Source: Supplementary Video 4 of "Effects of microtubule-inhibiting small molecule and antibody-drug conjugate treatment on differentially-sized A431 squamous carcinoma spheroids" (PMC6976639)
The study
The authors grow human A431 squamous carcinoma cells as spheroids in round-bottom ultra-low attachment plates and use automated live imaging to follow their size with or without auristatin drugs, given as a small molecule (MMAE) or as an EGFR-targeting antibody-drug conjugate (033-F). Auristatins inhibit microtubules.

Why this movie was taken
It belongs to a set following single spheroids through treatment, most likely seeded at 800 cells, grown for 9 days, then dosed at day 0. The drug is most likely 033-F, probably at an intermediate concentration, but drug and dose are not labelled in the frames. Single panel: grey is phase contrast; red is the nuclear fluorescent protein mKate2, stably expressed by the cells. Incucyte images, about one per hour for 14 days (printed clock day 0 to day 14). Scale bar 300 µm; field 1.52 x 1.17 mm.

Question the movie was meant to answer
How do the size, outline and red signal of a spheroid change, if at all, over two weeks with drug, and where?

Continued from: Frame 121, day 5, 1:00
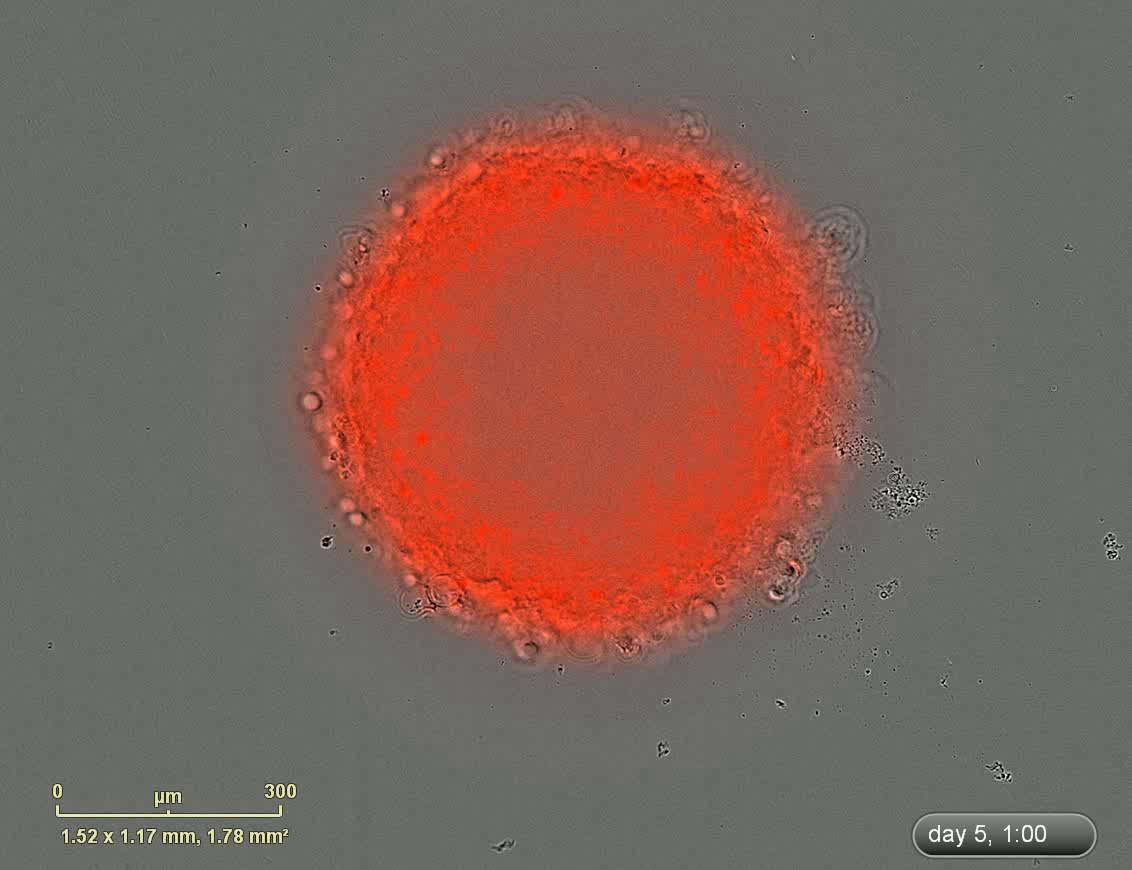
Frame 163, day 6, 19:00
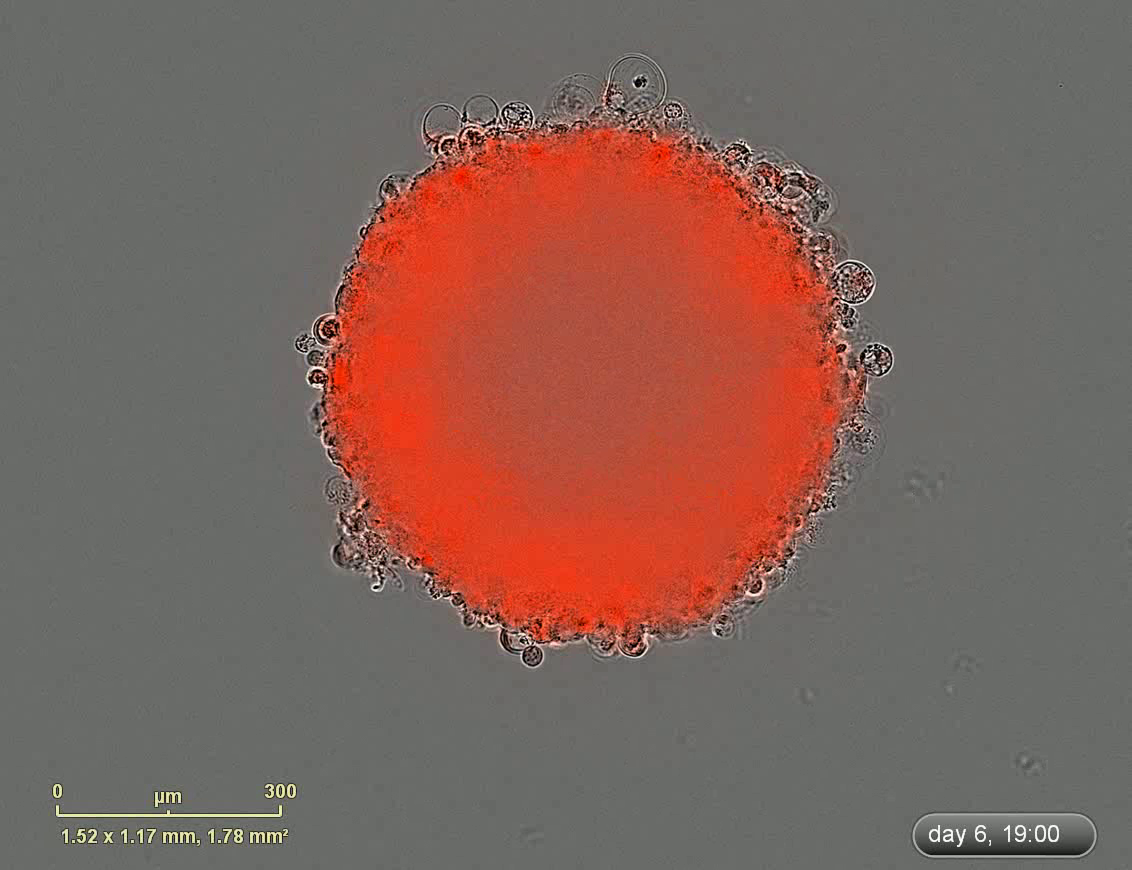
The spheroid is losing size very slowly, while its surface cells swell and rupture or detach and others nearby become damaged. With the equator in focus, the labelled body measures about 701 µm at day 5, 22:00 and 695 µm now. Each step is tiny, but it continues a steady drift from about 707 µm on day 3. The shell also fades, to roughly 12% below its day 3 strength, and the dim core narrows as its border softens, so labelled nuclei beneath the rim are probably being lost or making less reporter.

A large blister on the lower flank at 22:00 is gone seven hours later, and others now crowd the upper margin. The largest, about 80 µm wide, is clear except for one small dark body, possibly a collapsed nucleus or apoptotic remnant, suggesting terminal swelling. Other rounded cells are packed with granules or vacuoles, and a few still hold mKate2, so rim cells are probably at different stages of injury. This staggering fits cells entering mitosis, and becoming vulnerable, at different times.

A ragged clump now projects from the lower flank, hinting at local loosening. Beneath it, the shell remains mKate2-positive all round, so deep disintegration is not evident.

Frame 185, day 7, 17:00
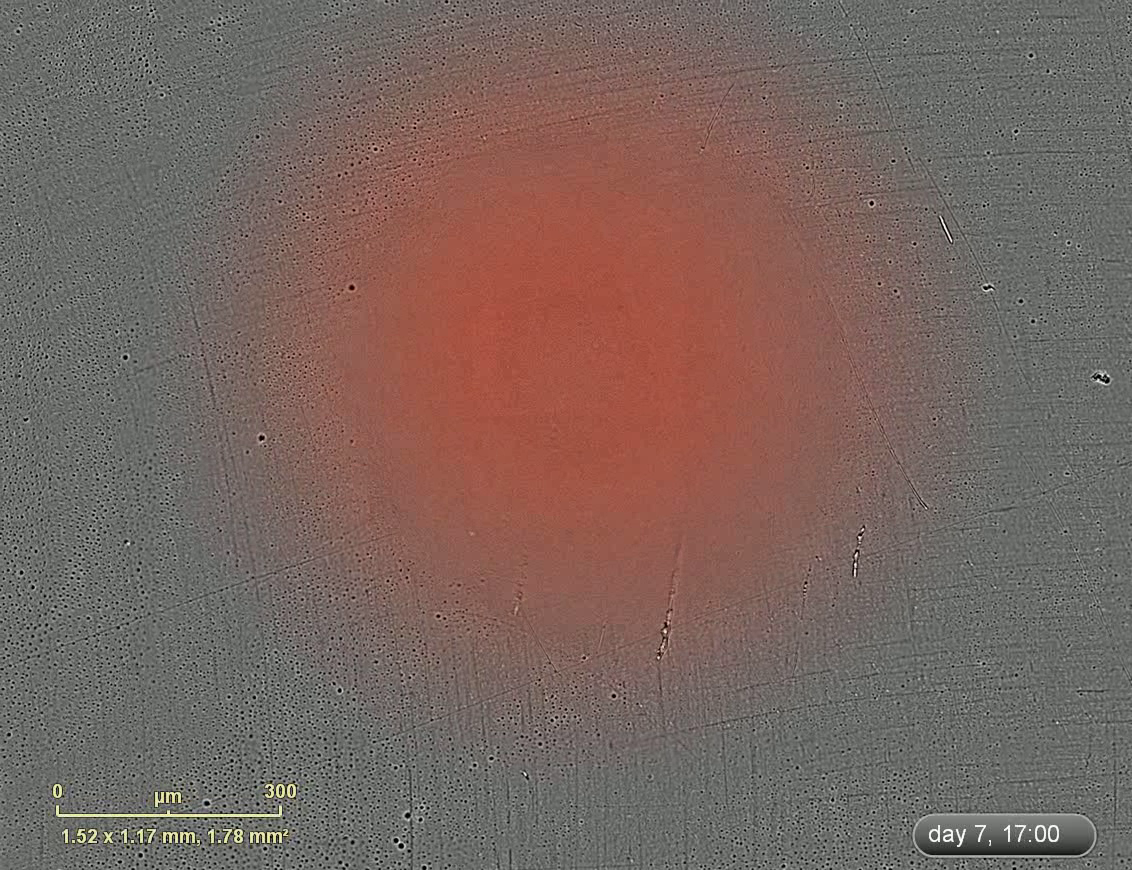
The spheroid keeps its cohesion and its slow decline through the early hours of day 7, and after that its surface cannot be read. At day 6, 23:00 the labelled body is about 694 µm across, a few micrometres less than a day earlier, with a continuous but gradually fading mKate2-positive shell around the dim core.

Rim cells go on changing. Within four hours the 80 µm blister at the upper margin blurs, though its dark body is still in place. A clear, mKate2-free blister of similar size appears on the adjacent flank, near a granule-filled rounded cell. The rim hardly turns between these views, so that cell may have swollen, although a change of focus could also expose another. The ragged lower clump is less prominent, so the loosening there has not spread.

From 4:00 to 17:00 focus sits on the well plastic. The mKate2 glow stays centred and nearly as strong throughout, arguing against dispersal or sudden loss of labelled cells. It is, however, about 12% weaker than in the same kind of view on day 4, which fits gradual loss of reporter from the tissue. Retained reporter does not prove viability, and moderate rim death or shrinkage could be missed.

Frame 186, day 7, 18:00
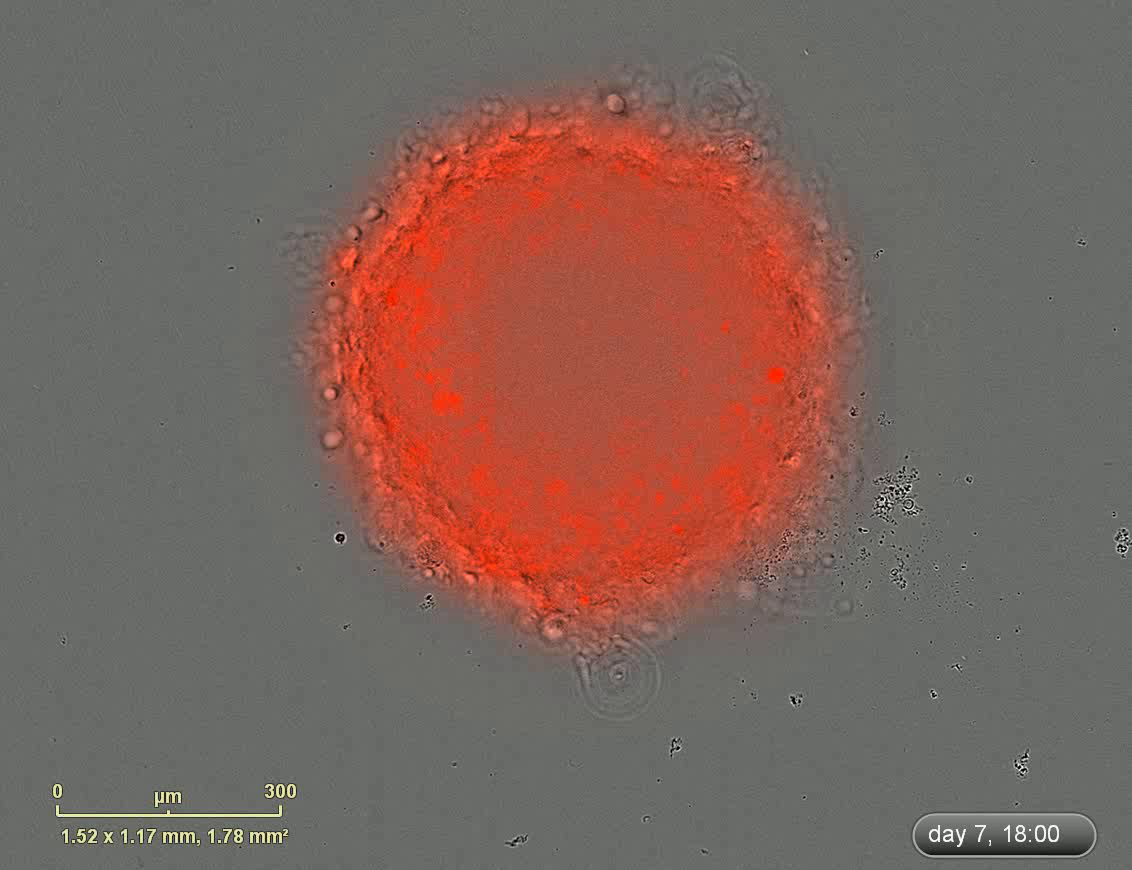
The spheroid came through the roughly 14 unreadable hours as a cohesive tissue. This frame restores focus rather than showing an hour of biological change. Its labelled body is as wide as in the last readable views at a similar low focus, with a continuous mKate2-positive shell around the dim core. Moderate shrinkage, which I could not exclude while focus was lost, now looks unlikely. The shell is about 5% fainter than in those matched views, so its slow fading went on out of sight.

Surface cells remain rounded and loosely attached. Two nearly mKate2-free blisters, about 100 µm across, protrude at the upper flank and lower pole; the lower one holds a small central body, possibly a nuclear remnant. They suggest continued terminal swelling, though defocus rings inflate their apparent size.

Within the shell, a few mKate2 patches reach 25-40 µm, larger than typical nuclei. They could be enlarged polyploid nuclei formed after mitotic slippage, or simply overlapping neighbours. Debris beside the lower flank remains limited, so dying cells are probably still mostly retained.

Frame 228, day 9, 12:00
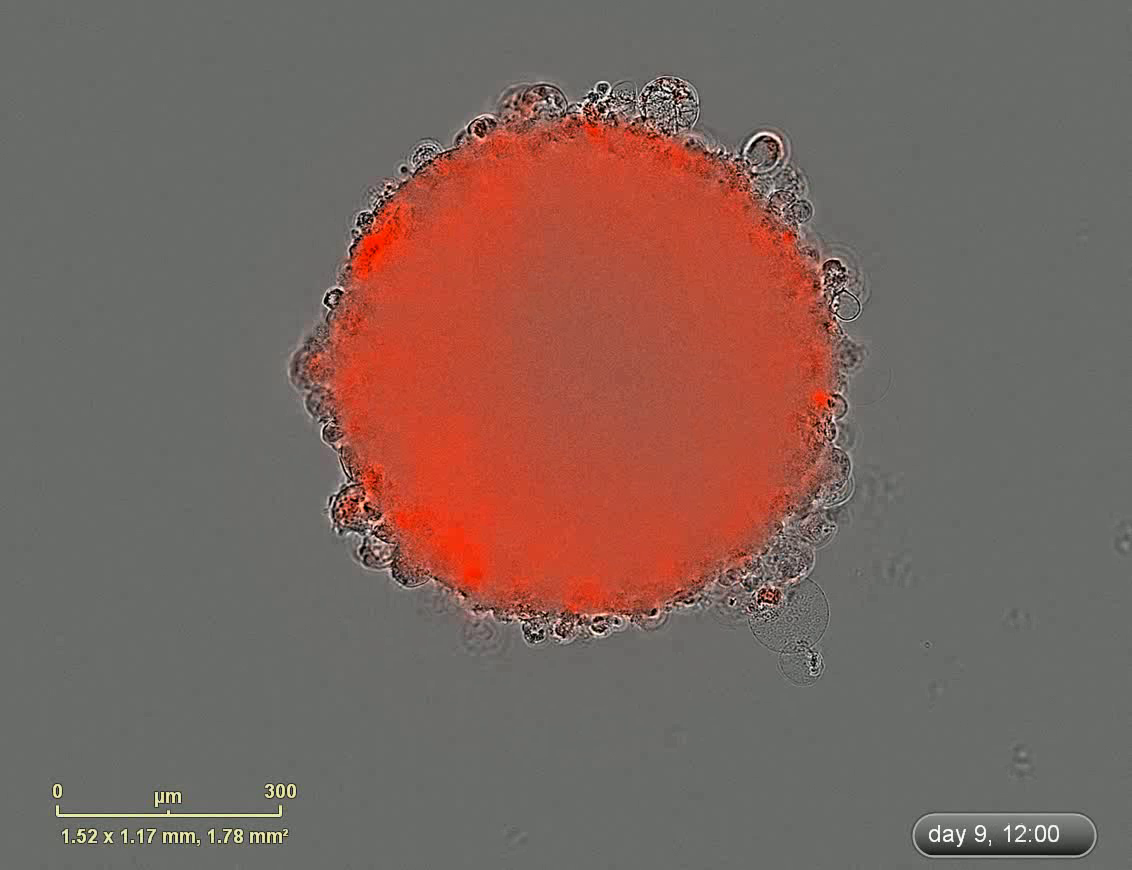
The spheroid is shrinking slowly, as loss of labelled cells outpaces any replacement. With the equator in focus, its labelled body measures about 687 µm through most of day 8 and 682 µm now, against about 701 µm late on day 5. That is about 3% in diameter, or roughly 8% less volume if the tissue is spherical. mKate2 falls faster than size: the shell is now about a quarter weaker than on day 3, so labelled nuclei are being lost or losing reporter within the shell as well as at its surface.

The tissue rolls as one body. It turns back about 60° by day 8, 1:00, then nearly 120° the other way by day 9, 6:00, with steps near 30° in an hour, and partly back again. Much apparent blister turnover is therefore movement. Some is real: one large granular blister beside a bright rim patch turns with it from day 9, 5:00 to 7:00 and has collapsed by 8:00. One clear blister on the lower flank reaches 100 µm beside an mKate2-positive body; others are packed with granules, some holding scattered mKate2, suggesting nuclear fragmentation or engulfed remnants.

Beneath the surface, large, sometimes lobed mKate2 patches recur at day 8, 1:00 and 22:00, modestly strengthening the case for enlarged nuclei after mitotic slippage. The shell remains labelled all round, so deep disintegration is not evident.

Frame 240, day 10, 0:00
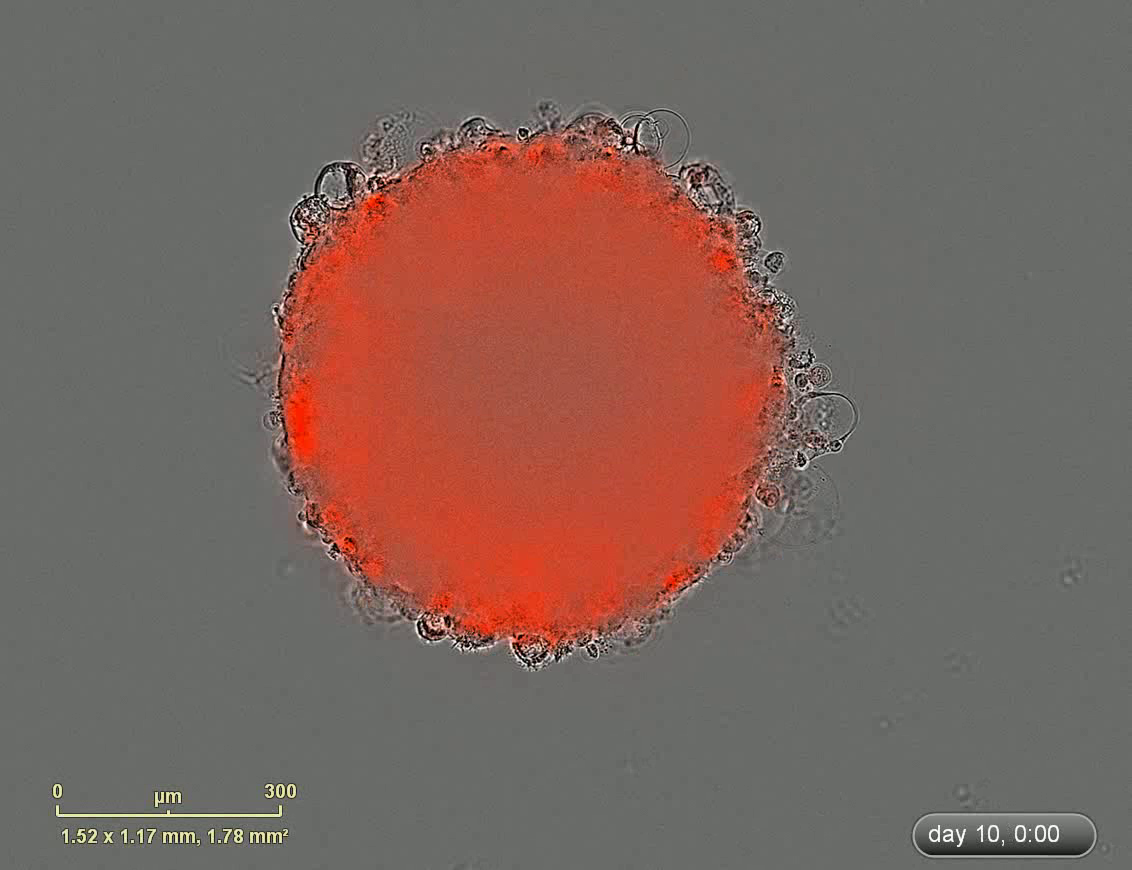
The spheroid lost very little size in these 12 hours and, after 20:00, turned again as one cohesive body. Its labelled diameter is about 679 µm, against 682 µm at day 9, 12:00, which continues the slow decline.

A bright mKate2-positive rim patch moves only about 10° to and fro until 20:00, then shifts by about 40-45° around the edge by 0:00, and the ragged flank and several swollen cells move the same way. This is probably passive rolling in the non-adhesive well, and it means blisters must be followed round the rim before their loss is blamed on death.

Some are lost in place: before the turn, the 100 µm clear blister on the lower flank goes within two hours while a small dark remnant stays nearby, which suggests rupture. Later a large blister seems to turn with the rim and end as a faint granular ghost. At 18:00, lower focus resolves many separate mKate2-positive nuclei, so the shell still holds labelled cells; their division or viability remains unproven.

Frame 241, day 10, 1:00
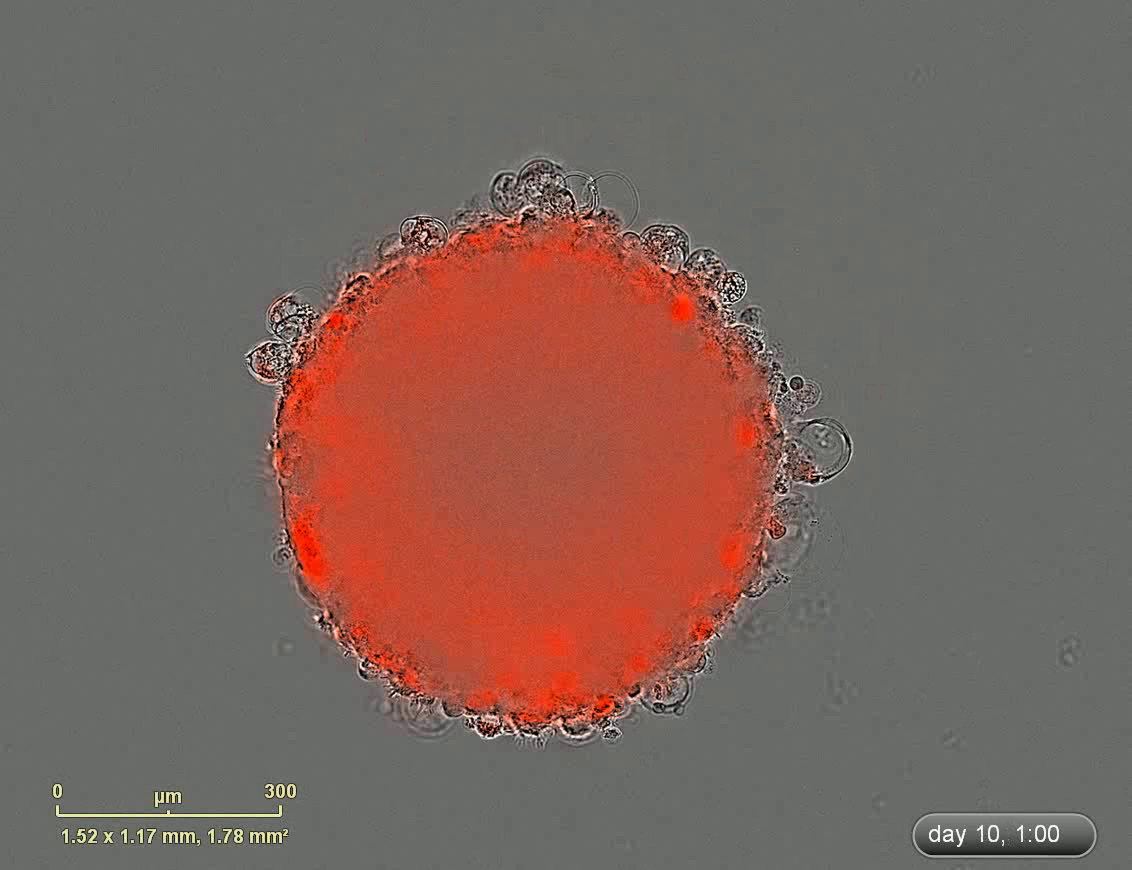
The spheroid goes on turning as one cohesive body without changing size. A bright mKate2-positive rim patch, a second spot on the opposite flank and several blisters all move about 10-15° around the edge in the same sense, close to the pace of the preceding four hours. Loose debris shifts with the tissue by the same 105 µm, so that displacement comes from plate or stage position. Because the debris does not turn, the rotation is real, and most likely passive rolling in the non-adhesive well.

The body stays near 675 µm, with its labelled shell and dim core unchanged. Once rotation is allowed for, most swollen cells match those of an hour ago, including a clear blister about 80 µm wide on the lateral flank, so they remain attached. One nearly clear blister on the upper flank now looks granular, and a neighbouring group at the upper pole protrudes further. That could be ongoing degeneration, but slight tilt or refocusing explains it equally well.

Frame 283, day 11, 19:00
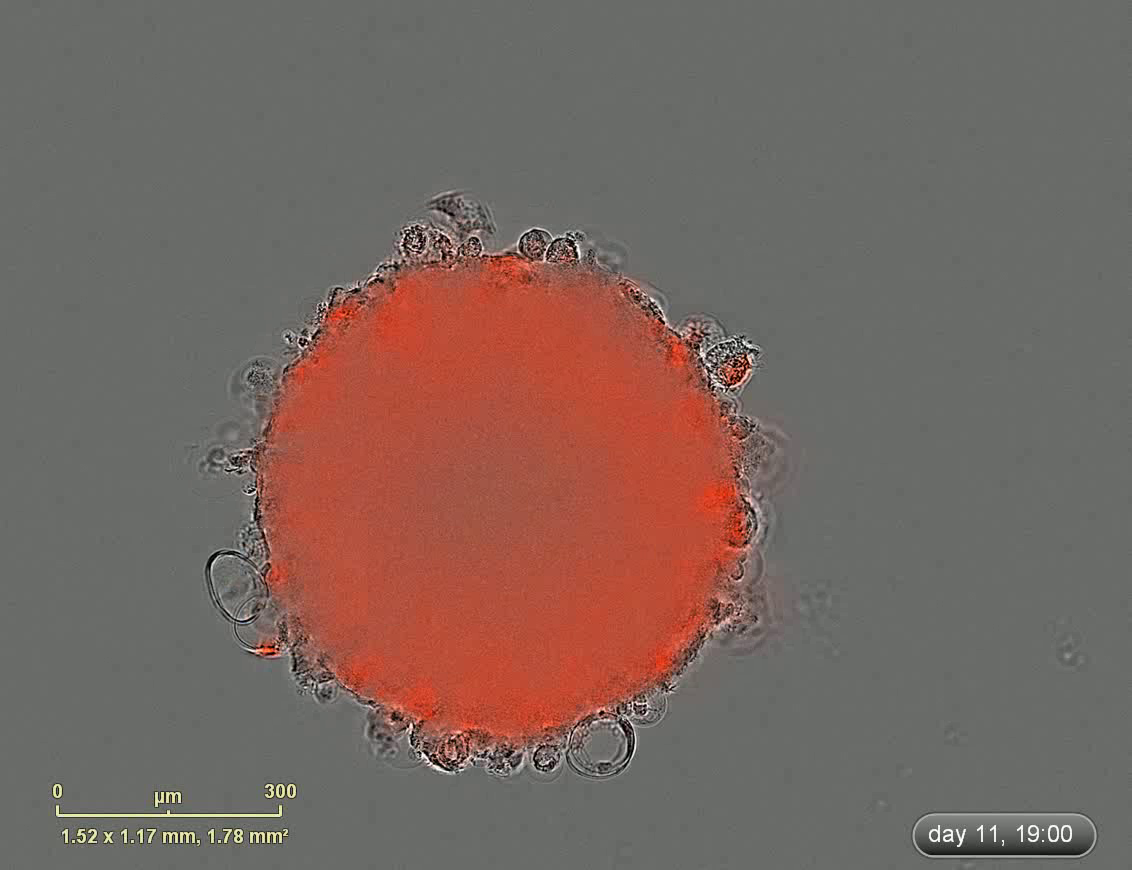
The spheroid is shrinking again, which makes a net loss of rim cells more likely. Its labelled body falls steadily from about 677 to 658 µm, roughly 8% less volume in under two days if the tissue is spherical; only a few micrometres of this come before day 10, 15:00. Compaction could contribute, but ragged, dying cells remain all around the margin. A fragmented clump with a collapsed blister hangs from one flank at 15:00. Once the rolling is allowed for, it becomes blurred and then much smaller by 22:00, suggesting break-up or shedding, although it could also be carried out of focus. Free debris hardly increases, so dying cells may mostly lyse or fragment in place.

From about day 10, 16:00 the tissue turns persistently in one sense, by almost half a revolution by the end. mKate2 in the shell falls about 14% over the interval, while the core barely changes, so the shell-core contrast softens. That fits loss of labelled nuclei, or of reporter, from the shell; it is steady in sharp views, so focus and rotation do not explain it. Two clear blisters now reach 90-100 µm. Beside one, a thin mKate2-positive crescent lies against a swollen cell's edge, perhaps a displaced nuclear remnant. The remaining shell is still broadly labelled and cohesive, so deep disintegration is not evident.

